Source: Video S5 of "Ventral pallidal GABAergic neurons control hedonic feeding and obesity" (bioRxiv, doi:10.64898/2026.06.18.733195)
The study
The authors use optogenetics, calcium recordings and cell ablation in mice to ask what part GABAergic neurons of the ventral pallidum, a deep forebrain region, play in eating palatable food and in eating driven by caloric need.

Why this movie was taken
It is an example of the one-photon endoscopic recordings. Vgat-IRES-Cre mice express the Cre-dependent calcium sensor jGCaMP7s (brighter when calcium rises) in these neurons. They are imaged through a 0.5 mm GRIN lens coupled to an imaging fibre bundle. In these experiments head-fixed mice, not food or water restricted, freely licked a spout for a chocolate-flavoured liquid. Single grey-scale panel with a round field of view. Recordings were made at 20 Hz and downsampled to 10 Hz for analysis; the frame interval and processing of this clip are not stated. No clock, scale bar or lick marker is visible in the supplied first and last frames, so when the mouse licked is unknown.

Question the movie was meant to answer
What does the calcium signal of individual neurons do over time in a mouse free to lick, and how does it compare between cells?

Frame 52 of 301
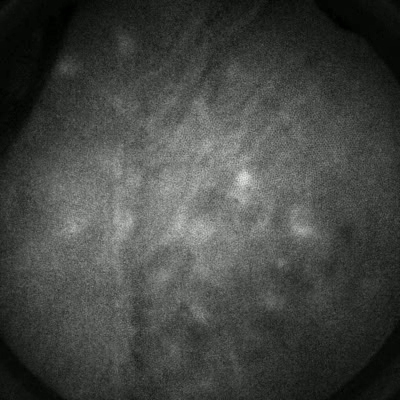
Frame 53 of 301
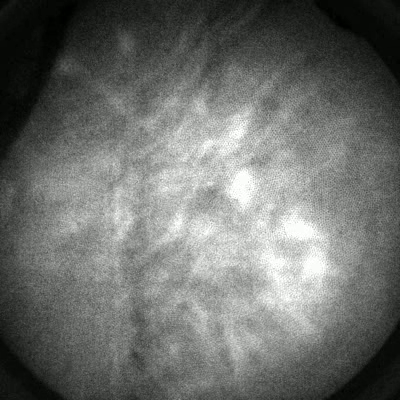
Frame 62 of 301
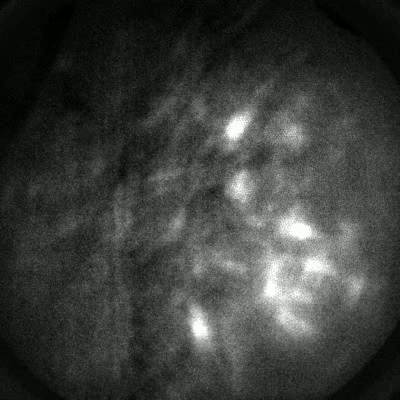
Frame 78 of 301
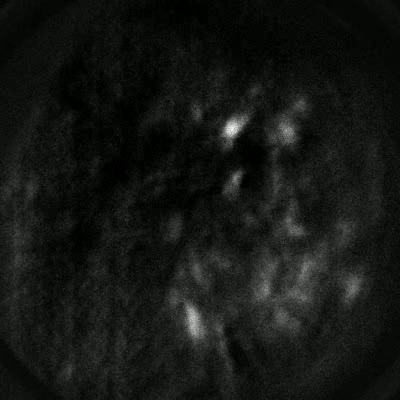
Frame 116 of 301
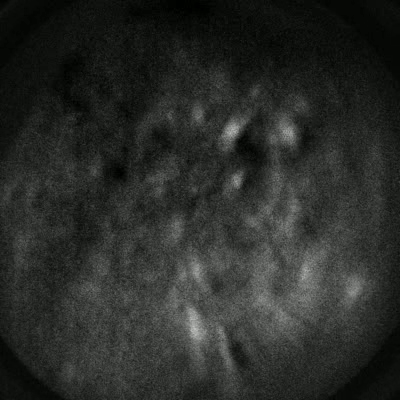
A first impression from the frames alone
The same tissue texture returns during two right-weighted surges, so movement may mark a behavioural state. Seen: around frames 52-62 and again around 226-237 the field shows oblique parallel streaks above and a vertical streak on the left, and the straight process of the upper-left soma is absent or very faint. Both episodes contain surges strongest in the centre and right. The surges at 140 and 166 happen in another state, with the straight process and arch around the dark patch visible. Inference: the tissue may repeatedly move to the same displaced position during one kind of behaviour, for example licking or body movement, while a particular ensemble is active. Displacement could thus be a crude stand-in for the missing lick record, or the cause of the apparent ensemble difference. The surge at 140, also right-weighted but without this texture, argues that motion is not the whole cause.

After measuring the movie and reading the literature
Recurring streaks: likely image shift, not a state
Streaks seen in two bright episodes of one deep-brain calcium movie are partly the same pattern, probably because the picture shifts slightly against a subtracted reference image, and since the estimated shift wanders within each episode and crosses the same values at other times, the streaks do not identify one behaviour.

The movie shows GABA neurons of the ventral pallidum through a lens and fibre bundle. The first reader saw oblique streaks in two episodes and proposed that tissue returns to one position in one behavioural state. Lick times, a calcium-independent channel and the unsubtracted recording are missing, and my displacement fit was not run on simulated shift-free data. The behavioural reading therefore cannot be tested, and the cause of any shift is inferred.

The streaks recur in 2 of 2 episodes. Their mean textures correlate at 0.59, or 0.64 without bright cells: the 92nd to 96th percentile of distant window pairs, high but not exceptional, and the episodes were picked after viewing. The texture of 52-64 also persists partly into 65-120. Three of five measured surges are right-weighted; two of those three carry streaks.

The texture is best explained by lateral image shift against a subtracted reference (about 0.8). In dim frames parts of the field are darker than outside it, textures reverse sign between blocks (-0.43), and shadows change side of the same cells. Displacement fitted separately agrees in 6 of 6 tile pairs (dx r 0.88-0.96, dy 0.53-0.84), and one soma follows dx (r 0.84).

Several results go against this or limit it. Three of 12 abrupt jumps match no other, including the entry to the first episode, and only 14 of 66 jump pairs reach |r| 0.5. The soma does not follow dy (-0.05). Fitted gain differs between tiles, and the model adds only 7-17 points of variance to one fixed pattern. The level outside the field drifts, unexplained.

The claim of one position fails. Displacement wanders within the episodes (second: dx -2.1 to +1.4), which are as far apart as average frames (1.79 v 1.73 SD). Of nine frames in their overlap zone, four (28, 44-46) lie outside both. Position hardly predicts right-left brightness.

Whether tissue or the frame moved is undecided. Three of three grid-like components follow dx from the opposite side (|r| 0.79-0.83), but their phase does not fit a shift and the rim changes are inconsistent. Displacement is faster in bright or brightening frames, possibly because texture scales with brightness.

The paper reports TurboReg but no residual motion for these data; Figures 3 and S6 do not show it. Motion contaminating calcium imaging is well known (PMC7318612). What remains is a caution about reading Video S5 by eye.

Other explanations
1. One reproducible behavioural position (first reader). For: mean displacement step is larger in episodes (0.54, 0.83) and at 139-143 and 165-168 (0.60, 0.71) than in quiet 180-224 (0.26); speed goes with brightness level (r 0.57) and rise (0.16). Against: positions wander, 4 of 9 overlap-zone frames lie outside both episodes, and 140 and 166 have the speed without the streaks. Speed is probably inflated by brightness, since texture jumps scale with it (rho 0.89). No lick record. About 0.1.
2. Fixed pattern visible whenever haze is bright. For: one fixed pattern alone gives 41-51% of texture variance; the left vertical streak lies near a vertical grid line of frames 1-26. Against: bright frames 17-22 match the streak templates at 0.04 and -0.03 in the upper field; signs reverse. About 0.1 for oblique streaks; undecided for the vertical one.
3. Spatial band-pass filtering, which Methods mention, could give dark halos and zeros without any reference subtraction. Against: shadows are one-sided and change side, and broad haze remains. Not excluded.
4. Axon or dendrite activity. Contributes; the tile agreement argues against it as the main source, but without a simulated null it is not excluded.
5. Axial shift. Not tested; about 0.1 as main cause.
6. Displacement causing right-sided surges. Log right/left brightness correlates -0.24 with dx, 0.02 with dy; detrended -0.06 and 0.15. Below 0.1.

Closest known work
Nearest opened: PMC7318612 (passages). Head-fixed two-photon imaging; breathing, locomotion and licking move the brain and can mimic calcium signals. Same: motion contaminating calcium movies. Differs: axial shift, cortical synapses, separate vessel channel.
PMC5871355 (opened, passages): one-photon microendoscope movies have large blurry background, and errors in its estimate corrupt cell signals. Same: haze and subtraction problem. Differs: motion-corrected input, no shift texture.
PMC7040435 (not opened, abstract): subtraction across frames makes artefacts when a fibre-bundle probe moves; closest mechanism, different method, not brain.
PMC9265215 (not opened, abstract): motion correction for head-mounted one-photon movies.
PMC13320888: source preprint.
Left as new: only a caution specific to Video S5; no new biology.

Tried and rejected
Block cross-correlation gave 1-3 px offsets, unreliable if a reference is subtracted. First landmark tracking used wrong coordinates (redone). Steepest-edge rim tracking failed in dim frames; a half-maximum version responded to imposed shifts, but rim slopes on dx and dy do not fit one rigid shift. Detrended dx v brightness: not significant (p 0.25); dy v brightness about -0.28 over a broad lag, no circular shift larger. Grid phase near 180 degrees, against a simple shift; tissue zone incoherent. In the left upper field, process and arch regions the 52-64 texture also matches 65-120 at 0.3-0.65, so it is not exclusive to the two episodes. Literature searches for lick-induced motion found nothing closer.

